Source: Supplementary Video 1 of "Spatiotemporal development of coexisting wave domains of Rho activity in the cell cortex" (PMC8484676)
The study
The authors use a two-dimensional reaction-diffusion model to study how the activity of the small GTPase Rho is organised in space and time in the cell cortex. The model has active Rho, inactive Rho and F-actin as a local inhibitor. They compare simulations with live-imaging records.

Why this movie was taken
It places experiment and model side by side. Left: cortex of a Patiria miniata (starfish) oocyte overexpressing the Rho activator Ect2, with induced expression of Δ90 cyclin B (which arrests Cdk1 inactivation), and treated with roscovitine, a Cdk1 inhibitor; images come from earlier published data (Bement et al., 2015). Right: simulation with strong noise inside a cell-shaped outline taken from the experimental image, started from a homogeneous state. Both panels are greyscale; brighter should mean more active Rho. The cell is about 210 µm across. No clock or scale bar is visible in the frames supplied; the paper gives 19 s per frame for the starfish recordings, but whether this movie keeps that spacing is not stated.

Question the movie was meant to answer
How is Rho activity distributed over the cortex, how does it change over time, and how far do oocyte and simulation resemble each other?

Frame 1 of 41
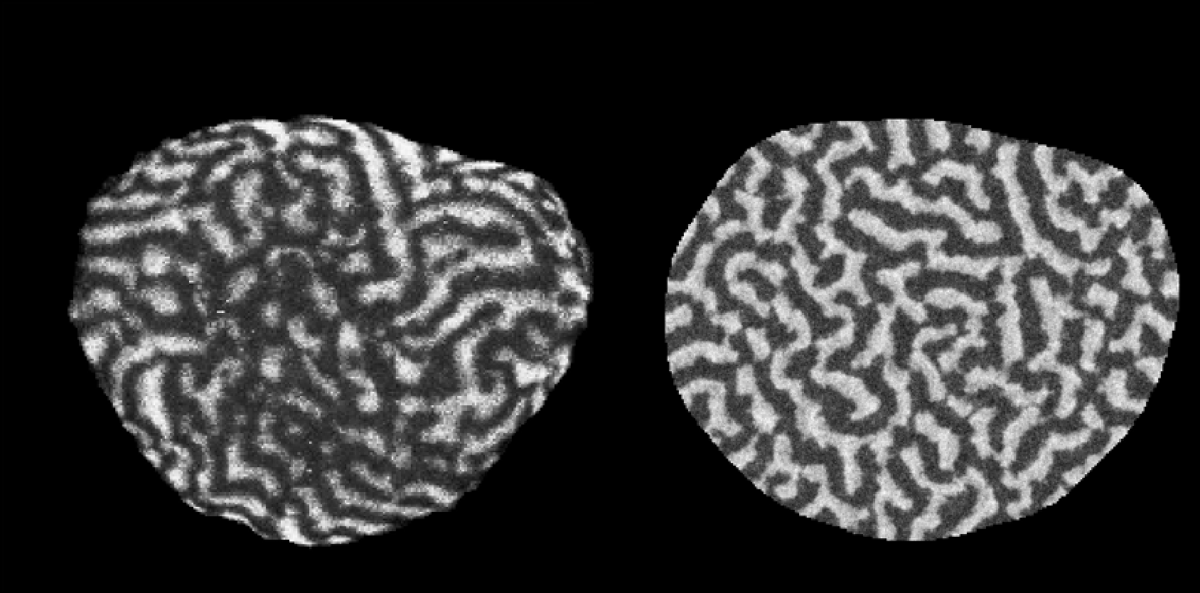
The cortex of this starfish oocyte is an excitable sheet in which Rho cycles between an inactive form and an active, membrane-bound form. Ect2 loads Rho with GTP, and earlier work indicates that active Rho promotes its own activation, while the F-actin it assembles follows with a delay and helps switch it off. Fast local activation with slower inhibition can produce travelling waves, which normally accompany the cortical contractility of cell division. Here excess Ect2 strengthens activation. Δ90 cyclin B would hold Cdk1 active, but roscovitine inhibits the kinase, probably relieving its restraint on Ect2. The comparison asks whether Rho, its inactive pool and F-actin inhibition suffice to explain the resulting dynamics.

Rho activity is already patterned across the whole visible oocyte cortex, in bands often roughly 10–17 µm apart. Toward the flanks these bands run long and parallel, whereas the central cortex holds shorter, dimmer patches, so activation or wave coherence probably varies regionally; the tighter spacing at the rim may partly reflect cell curvature. The simulated cortex has also left its homogeneous start, but its branching labyrinth is more uniform in strength and less aligned. A single frame cannot show whether either pattern travels.

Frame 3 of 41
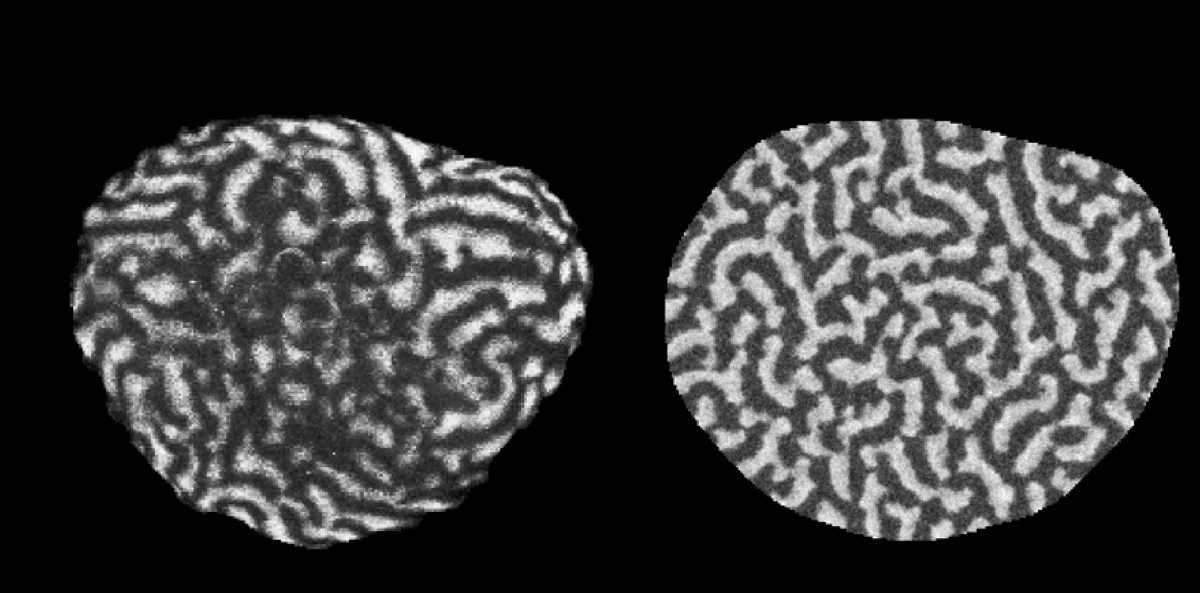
Rho activity turns over at each spot while the cortex as a whole stays patterned, so these bands are dynamic states of the membrane and not fixed domains. On the oocyte's flanks the long bands shift and reshape but largely keep their alignment, which suggests coherent fronts. Near the top, patches have extended into facing arcs around a quieter zone, and a hooked band on the right flank has changed curvature, perhaps around a rotating wave end. The central patches are rearranged and remain dim and short.

Probably Rho self-activation spreads into recovered cortex while delayed F-actin inhibition silences the territory behind, although this movie does not show F-actin. The simulated cortex behaves comparably: its bands advance by roughly 2 µm per frame, so over two frames they have shifted by about a third of the spacing between them. Bands that seem to come apart or join over this interval are therefore largely fronts moving on, and need not mean that noise is breaking them. Taken one frame at a time the steps are short enough to follow most fronts.

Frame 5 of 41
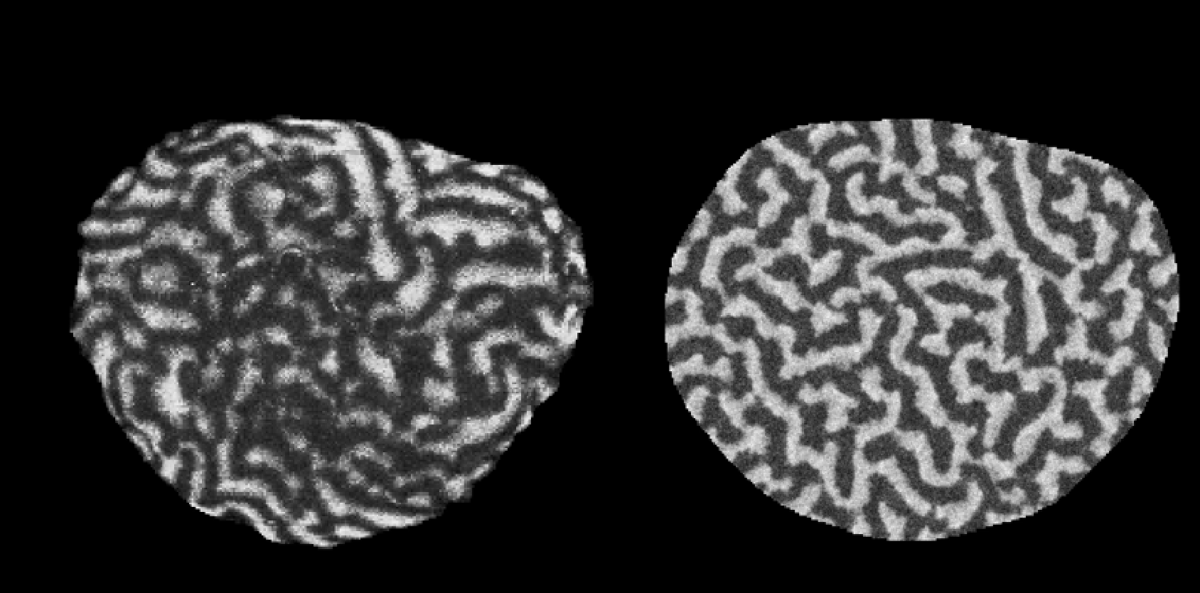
Rho activation reinvades cortex that had been quiet, so inhibition behind a front is temporary. Near the oocyte's top, patches of active Rho appear inside the formerly quiet zone while the left-hand arc shifts away from it; on the left flank, a patch becomes encircled by a quiet ring and then an outer, broken band. Both look like local wave centres, either pulsing foci or paired rotating ends, although two steps cannot show repeated emission. Probably F-actin there has declined enough for Ect2-driven activation to win again.

On the right, bands extend toward the centre, and some central patches have lengthened and brightened, so that region is excitable, with the weakest activity now lower down. The hook on the right flank opens without a clear turn, weakening the rotating-end reading.

In the simulation, active Rho at frame 4 fills almost exactly the gaps that were quiet at frame 1, and by frame 5 the bands have moved on again. Modelled Rho therefore switches between active and quiet in about three frames, everywhere with the same strength, so it lacks the oocyte's regional contrast and long-range alignment.

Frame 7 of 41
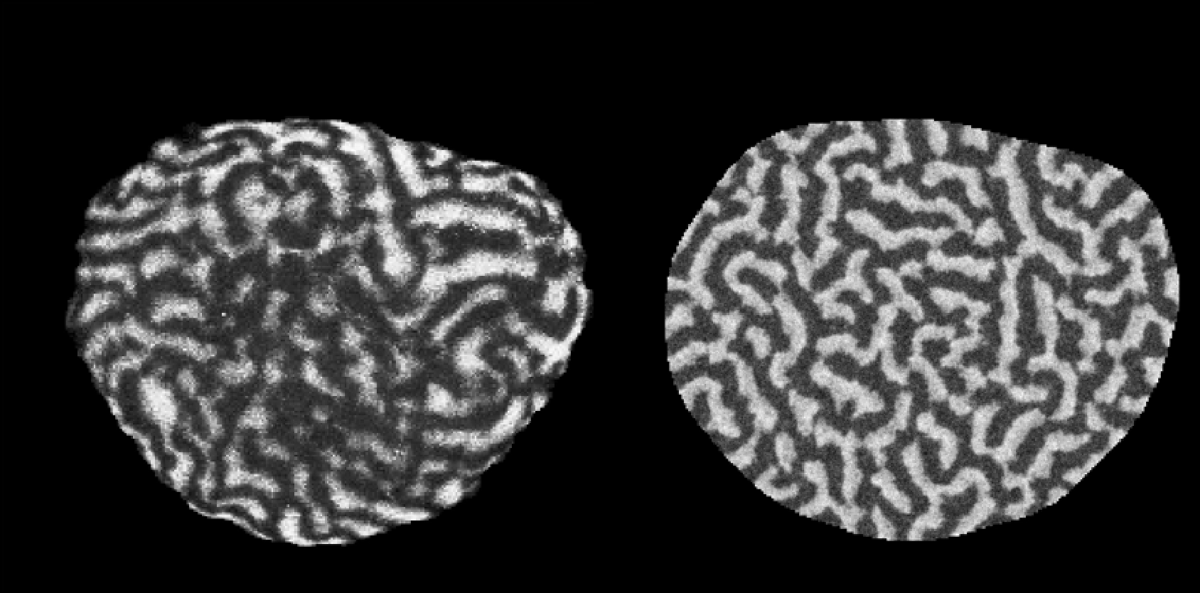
Rho activity on the oocyte's upper right flank behaves as a travelling wave train. Three stacked bands move toward the upper rim, each shifting only about 2 µm per frame, a small part of their spacing, so their direction is clear. The outermost band breaks up near the rim. Rho activation presumably spreads into recovered cortex ahead while delayed F-actin inhibition ends it behind.

Closer to the centre, fragments join into a continuous diagonal band, and another band extends around the free end of a long band, leaving a quiet gap between them. That gap fits a refractory zone, which would keep neighbouring fronts from merging. Near the top, nested arcs now surround a pair of curved patches, supporting a local wave centre. The left-flank ring has opened as its front moved on.

The simulated cortex at frame 7 closely repeats its pattern of frame 1, down to the long bands at upper right, so every modelled spot has completed one cycle of activation, silence and recovery in six frames. Its order is local, but it is a regular oscillation and not random renewal.

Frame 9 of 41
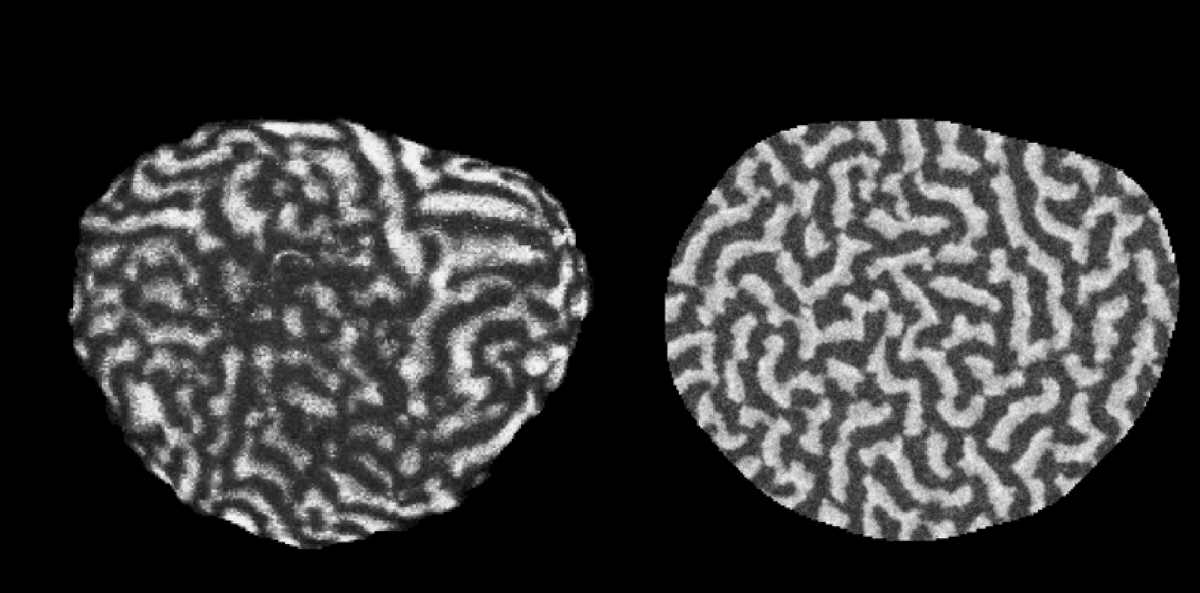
Around a point on the oocyte's right flank, Rho activation now forms nested arcs that advance outward, toward the central cortex and the upper rim. The curved patch seen there earlier lengthens into an arch, a smaller inner arc follows it by several micrometres, and farther out a separate patch links up with a branch to form an outer arc. This revives the wave-source reading I had weakened, though rotation and repeated pulsing remain indistinguishable.

The stacked bands above keep moving toward the rim at roughly 2 µm per frame, so recovery ahead of them is probably regular. The lower one broadens and dims. Nearer the centre, the extension around the long band's free end breaks apart, and the free end approaches the stacked bands without fusing, consistent with a refractory gap. At the top, the patches spread outward from a centre that falls quiet by frame 8 and begins to light up again at frame 9, as expected if that cortex has recovered from inhibition.

In the simulation, bands travel as trains at much the same speed, about 2.3 µm per frame, and at upper right stacked bands move away from the rim one behind another. Outward-moving fronts are therefore shared with the model.

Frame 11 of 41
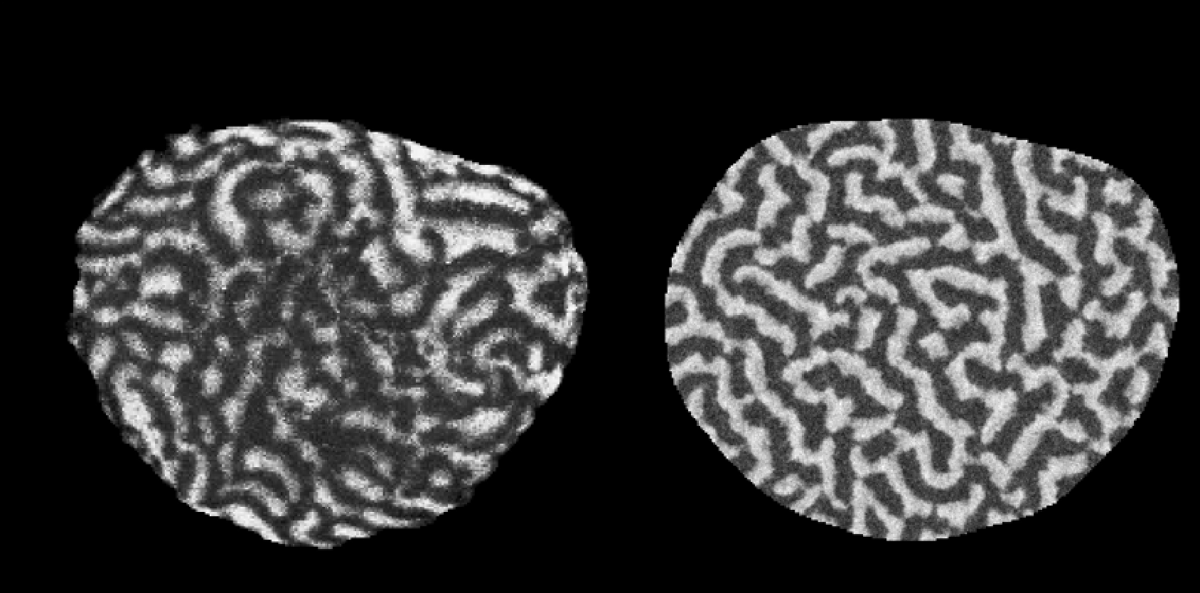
Local sources on the oocyte cortex fire repeatedly. Near the top, paired arcs of active Rho spread into an almost closed ring, roughly 45 µm across, around a central patch that broadens from a small spot. That spot peaks at frame 10, after a first firing around frame 4, so the cortex there had recovered from probable F-actin inhibition while the previous front was still travelling outward. This favours a repeatedly firing focus, though paired rotating ends remain possible. On the left flank a spot likewise reappears inside a broken ring, where one was seen at frame 5.

On the right flank the innermost arc widens, but the arch ahead of it breaks into separate segments as its outer end merges with activity near the rim. Uneven recovery could break a front this way. The stacked bands still creep rimward, and patches brighten beside the long band's free end, in previously weak central cortex.

The simulated cortex is repeating its own cycle: frame 11 closely matches frame 5, and fresh bands keep following older ones away from the upper right rim. The model thus also sends out successive fronts, without the oocyte's closed ring so far.

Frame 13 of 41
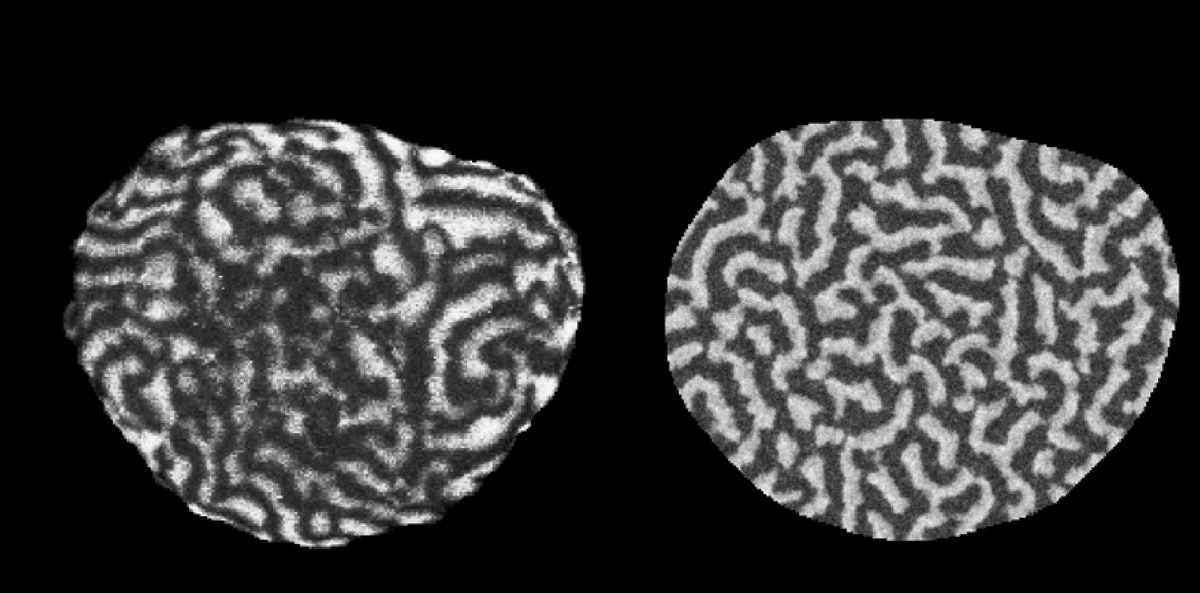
Rho activity on the oocyte's right flank is organising into a curling wave. The broken arch rejoins and lengthens into a C-shaped front, while the activity inside it first consolidates and then forms a hook around a small quiet core, still continuous with a band running toward the rim. A front curling around its own free end points to a spiral: activation there probably keeps advancing into cortex just released from F-actin inhibition. That now favours rotation over a pulsing focus, though a full turn has not been seen. A smaller hook also forms on the lower left flank.

At the top, the centre falls quiet again as its activity moves outward into patches on either side, while arcs persist on the right. The source has entered the silent part of its cycle and has not stopped. The stacked bands still creep rimward.

In the simulation, frame 13 closely repeats frame 7, including a small active spot within nested arcs on the left, so focal shapes return there every six frames. The modelled fronts keep their routes from one cycle to the next, with shorter hooks than the oocyte's.

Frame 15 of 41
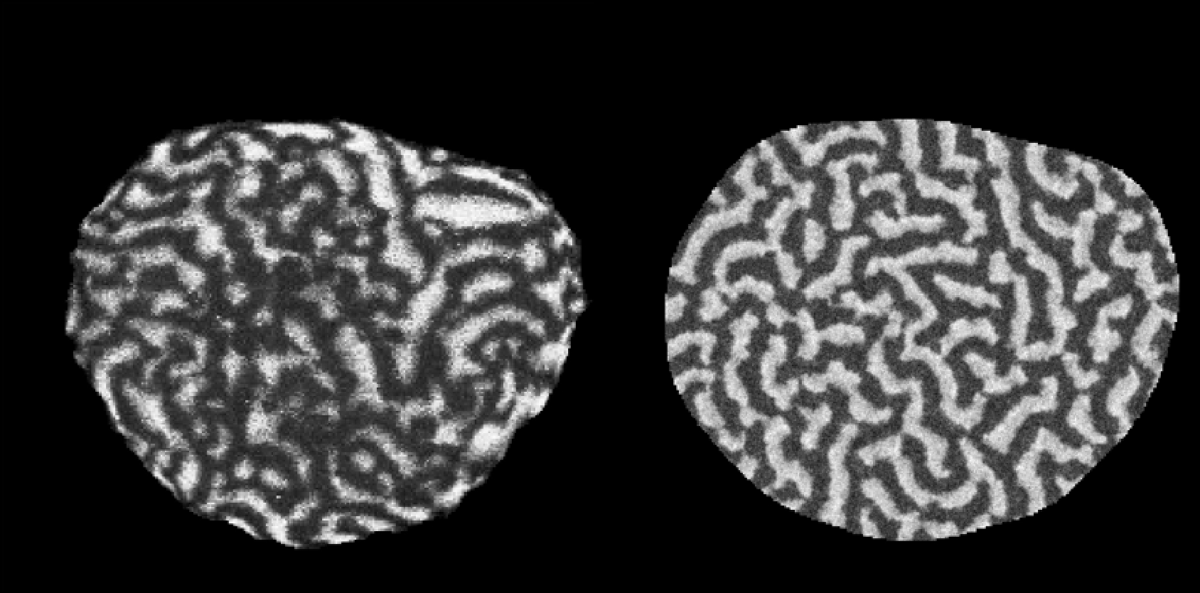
Waves of Rho activation keep spreading from the oocyte's right flank, but their inner end is not turning as a clean spiral. The hook widens into an arch and moves outward as the C-shaped front ahead of it breaks and shortens to a patch. Its quiet core then regains several spots of activity, so recovered cortex seems to reignite piecemeal. That weakens the rotation I favoured last time; a ragged source, or several short-lived wave ends, fits as well.

Farther out, a faint arc brightens and joins the long central band, so the quiet gap there was temporary, probably lasting only until F-actin inhibition declined. The stacked bands still creep rimward.

At the top, the patches spread into nested arcs that break up as they go, around a centre that is still quiet, while a small ring about 20–25 µm across forms around a spot low in the central cortex.

In the simulation, the left hairpin lengthens and then gives way to bands in what had been its gaps, as the local cycle passes to its other half; frame 15 again resembles frame 9.

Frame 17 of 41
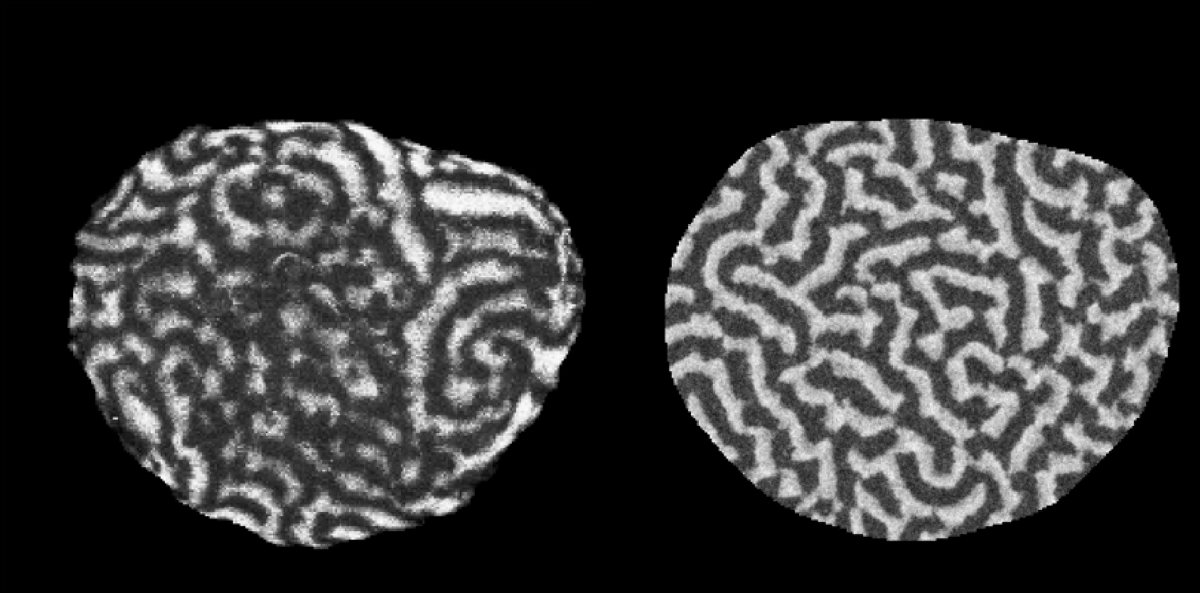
The right-flank source on the oocyte is reorganising into a spiral of active Rho, so I gave up on rotation too readily. The ragged core joins into a hook, which then curls more tightly around a quiet centre. Outside it, a longer front extends around the toward-centre side, giving nested turns. Beside the hook's inner end, activity has gone round in one sense by more than half a turn since frame 13. Probably activation keeps curling into cortex that has just escaped F-actin inhibition, and the spiral can recover after its core breaks up.

Near the top, fragments rebuild first a left arc and then a nearly closed ring around a central spot, again about 45 µm across. The centre has now fired around frames 4, 10 and 17, an interval of six to seven frames, which strengthens the case for a persistent source there. Between the two sources, the long central band breaks into dim patches, and the small lower ring disperses, so central activity stays poorly coordinated.

The simulation again nears its pattern of six frames before, while its upper right source continues to send arcs away from the rim. Its curls are smaller than the oocyte's nested spiral, but its fronts are as regular.

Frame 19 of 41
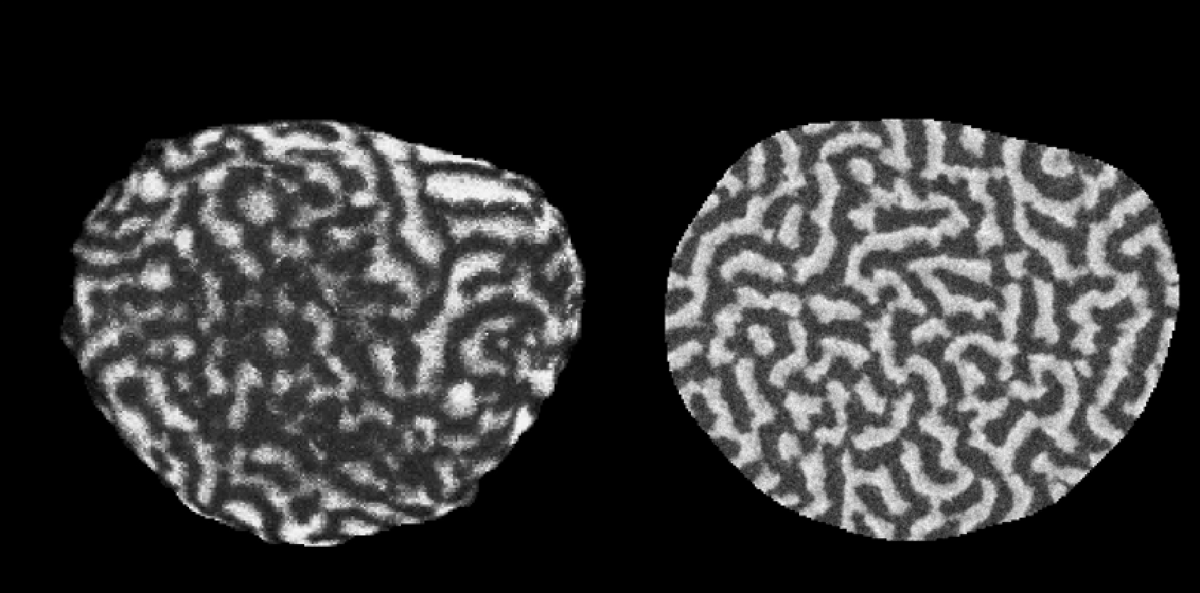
Rho activity on the oocyte's right flank keeps sending out fronts, but the spiral core is unstable in shape. The hook closes nearly into a small ring, then widens into a C open toward the rim, with separate spots inside. Activation probably reaches cortex whose F-actin inhibition has declined unevenly, so the tip breaks up; even so, activity beside it has now gone round nearly one full turn since frame 13. Farther out, the following arch catches up with the outer front and partly merges with it, so refractory spacing is not maintained everywhere. The stacked bands still creep rimward at about 2 µm per frame, and the lower one brightens.

At the top, the ring breaks and its central spot goes quiet; a broader patch then lights up several micrometres away. Activity returns, but the focus is not strictly fixed.

In the simulation, a ring about 30 µm across surrounds a spot on the left at frame 19, where a spot within arcs was seen at frames 7 and 13. At upper right a spot lit at frame 18 becomes partly encircled, behind arcs that moved away from the rim earlier. The model therefore forms recurring focal sources and successive outward fronts, as the oocyte does.

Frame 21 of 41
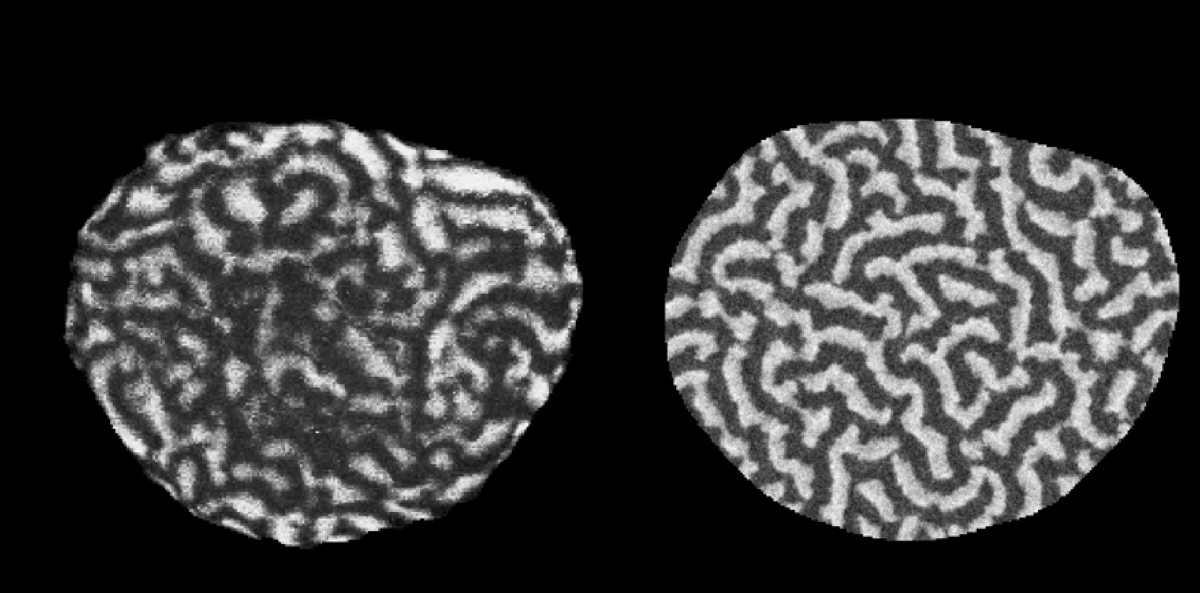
Rho on the oocyte cortex keeps reigniting at the same two sources, but each source rebuilds in a new shape. At the top, the central patch brightens and elongates, then a second patch lights up beside it beneath an arch of active Rho, with a narrow quiet gap between the two. This resembles the paired patches seen earlier, so facing wave ends now fit at least as well as one pulsing focus.

On the right flank, the C curls briefly, then opens into a wider arch over scattered spots. Although the visible curl breaks, activity beside it has completed slightly more than one turn since frame 13. The front outside it shortens at its lower end. Probably F-actin inhibition lifts unevenly near the core, leaving broken tips. Fragments low in the central cortex join into a short band, so activation still reaches that weak region.

In the simulation, the left ring gives way to parallel bands at frame 20, as happened at frame 14, so this is a repeated stage of its cycle. Near its centre, a band extends around a lengthening spot, making a nested curl closer to the oocyte's hooks, though its persistence is untested.

